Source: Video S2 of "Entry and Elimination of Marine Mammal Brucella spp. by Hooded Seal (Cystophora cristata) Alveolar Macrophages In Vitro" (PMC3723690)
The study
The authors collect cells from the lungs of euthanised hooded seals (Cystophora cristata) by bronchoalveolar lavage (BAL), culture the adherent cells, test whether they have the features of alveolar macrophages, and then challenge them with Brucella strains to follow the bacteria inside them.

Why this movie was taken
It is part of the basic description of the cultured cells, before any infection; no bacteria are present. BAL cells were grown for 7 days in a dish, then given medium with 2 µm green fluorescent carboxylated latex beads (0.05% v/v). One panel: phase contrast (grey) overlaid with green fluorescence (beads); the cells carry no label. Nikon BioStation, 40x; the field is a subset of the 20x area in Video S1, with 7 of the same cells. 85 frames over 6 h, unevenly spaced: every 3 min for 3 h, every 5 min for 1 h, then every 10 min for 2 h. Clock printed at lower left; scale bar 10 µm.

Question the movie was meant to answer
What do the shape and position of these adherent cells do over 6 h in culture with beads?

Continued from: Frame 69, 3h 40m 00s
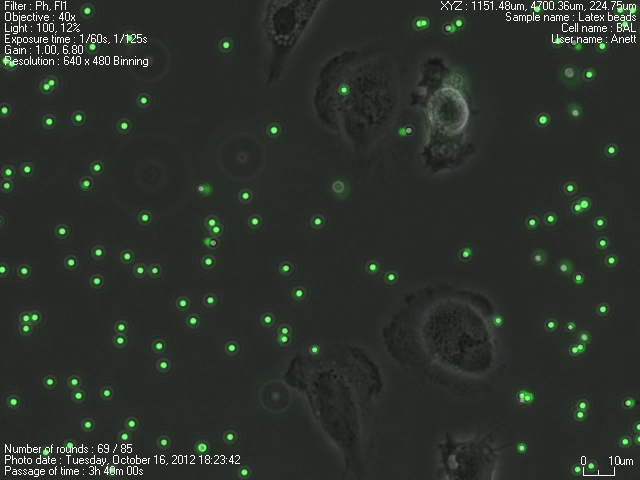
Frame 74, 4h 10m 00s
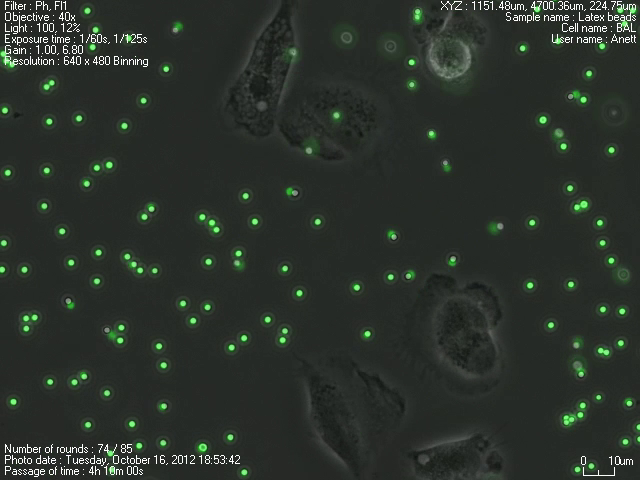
The upper right macrophage stalls while two fronts compete, then travels once one yields. Its body rounds up, re-stretches between opposing lobes by 3h55, and shows little net shift until the lower lobe shrinks at 4h00. It then moves about 19 µm toward the surviving lobe in 10 min. A defocused bead ring stays with it but tracks from the top around the left flank to the rear by 4h00, where haze remains. If this is one bead, cortical flow or body rotation probably carries it, favouring surface attachment over engulfment.

The central cell keeps its bead as it moves, the bead shifting about 9 µm with it. From 3h50 that bead blurs slightly and dims while settled beads stay sharp, so it has risen above the dish, over or into the granular body; dragging underneath no longer fits. Durable hold is stronger, uptake still unproven. A second bead at its edge is too recent to judge. The kidney-shaped cell glides in beside it, its former tail broadened into the leading end: another reversal.

The lower left cell's fan does not last: its lamella turns to the right flank, leaving a fine, probably retracting strand. The resident stays put, its lamella swinging to the upper right, while nearby beads come and go.

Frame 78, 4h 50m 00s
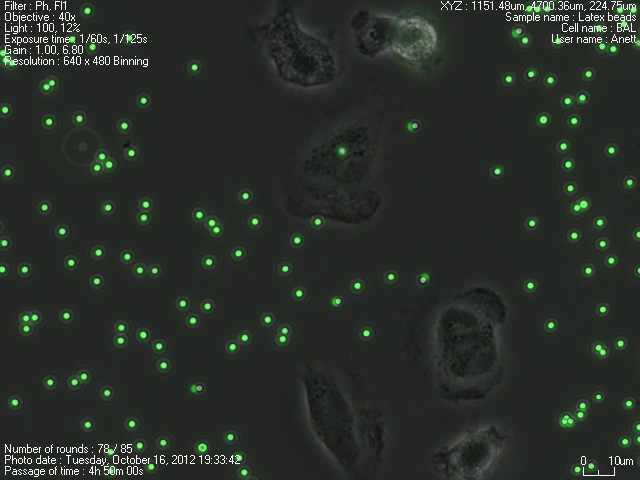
The central macrophage keeps its bead through another change of front. It spreads a broad, ruffled lamella about 20 µm into the open, while the bead moves about 12 µm and stays over the granular body, still slightly out of focus above the level of the settled beads. Its hold now outlasts several shape cycles, but firm binding on the upper surface and engulfment would both fit. The second bead at its edge is gone within 10 min, so that encounter was transient.

The kidney-shaped cell backs away from this neighbour and nearly leaves by 4h20–4h30, then returns broad end first. Contact repulsion could explain the retreat, but not the return.

The upper right cell stretches, rounds and stretches again, with a ruffled lobe on a narrow neck. Bead signal gathers opposite that lobe at 4h30 and 4h50, consistent with rearward cortical flow.

The lowest cell extends a thin process to the resident by 4h30, keeps contact at 4h40, then retracts into a spiky, compact form. The resident and lower left cells remodel lamellae with little body movement.

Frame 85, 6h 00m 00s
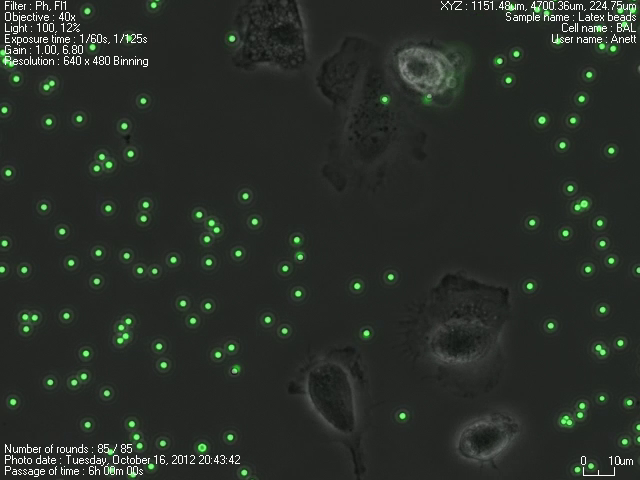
The macrophages end the 6 h still motile, changing fronts without settling on one direction. The central cell travels toward its upper right neighbour and meets it by 5h40, then spreads several lamellae while staying close, so contact does not force lasting retreat. Its bead moves about 28 µm with it, then roughly 9 µm back, passing from over the granular body to its edge and returning to sharp focus by 5h30, as expected if it moves from a thick part of the cell to a thinner one. It first lies on the side facing travel, so steady rearward flow cannot explain its whole path. Durable holding is convincing; engulfment remains unproven.

The upper right cell stretches and rounds repeatedly, keeping its haze, with several bead rings now visible at one flank, so its signal comes at least largely from attached or ingested beads. The kidney-shaped cell flattens and shows many large vacuoles without bead signal, probably endosomes or macropinosomes, before partly leaving.

The lower left cell forms a ruffled front and thin tail, while the resident swings its lamella again yet barely moves.

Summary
These adherent lung cells behave like macrophages. Actin-rich lamellae compete to become the front, adhesions hold the substrate, and contraction probably releases the rear. They crawled before beads appeared at 9 min. The elongated upper cell reversed by 12–15 min, and the thick cells repeatedly rounded and re-spread. From 39 min to 1h12 the vesicle-rich cell moved off at about 1 µm/min, reaching the field's edge around 1h57, while the lower right cell swung its lamella around an almost stationary body. A fast cell that entered later stretched against an anchored tail, then its rear recoiled about 25 µm by 2h12. Large bead-free vacuoles came and went, probably from macropinocytosis or endosome fusion.

Most early bead contacts failed. The phase-bright cell, later the upper right cell, carried bead signal from 1h15 to the end; it had no such fluorescence before, and its neighbours had none, so autofluorescence is unlikely. The entering cell carried a bead about 33 µm from 1h45 to 1h57. The central cell, originally the ruffled upper one, kept one bead from 2h03 to 6h00 through many changes of front. Lasting attachment is convincing, engulfment unproven here. Motility persisted to the end.

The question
The cells continually change shape and front, but constant crawling seldom adds up to net travel. They flatten, elongate, round up and reverse within minutes. Of the seven starting cells, only the vesicle-rich one leaves for good; the elongated one ends about 20 µm from its start and the other five within about 11 µm, although several wandered much further meanwhile. The movie answers this clearly for these cells: compare 0h00, 0h18 and 0h39 for early remodelling, 1h12–2h21 for migration, and 6h00 for end positions.

It answers only partly whether beads influence this. Motility preceded the beads, but the bead-free baseline is just 6 min, there is no parallel bead-free control, and some cells are partly out of view for long periods.

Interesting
1. A bead-poor band runs through the area the cells occupy and cross, while beads accumulate on both sides (2h21, 6h00). In the 20x movie of the same field, bead density is nearly even at 39 min and the band lags roughly two- to fourfold by 6 h. Few beads ever settle for long inside it, and many settled beads on the side crossed by the travellers are later lost. Cells may sweep beads off, carry them out or prevent settling. The pattern is clear, its cause uncertain. Track every bead against cell paths, with cell-free and actin-inhibited controls.

2. Most of these cells reverse repeatedly and end near where they began, while one migrates steadily away. This could be local search, confinement by neighbours or distinct adhesion states. I am confident of the behaviour, not its meaning. Long tracks with live actin and adhesion reporters, and perturbed myosin, would test it.

3. The central cell holds one bead for about 4 h while most contacts fail elsewhere. In mouse alveolar macrophages, class A scavenger receptors support binding and uptake of uncoated particles, including latex beads (PMC2427050), so receptor level could limit capture here, as could bead coating or cell state. The bead rises above the level of settled beads from 3h50 to 5h20, so it is on top of or inside the cell and not dragged beneath. In a companion field of the same experiment, cells gather several beads over their bodies, described by the authors as phagocytosis, so uptake is plausible here. Confocal z-stacks with a membrane label, quenching of outside beads, and opsonised versus plain beads would distinguish binding from uptake.

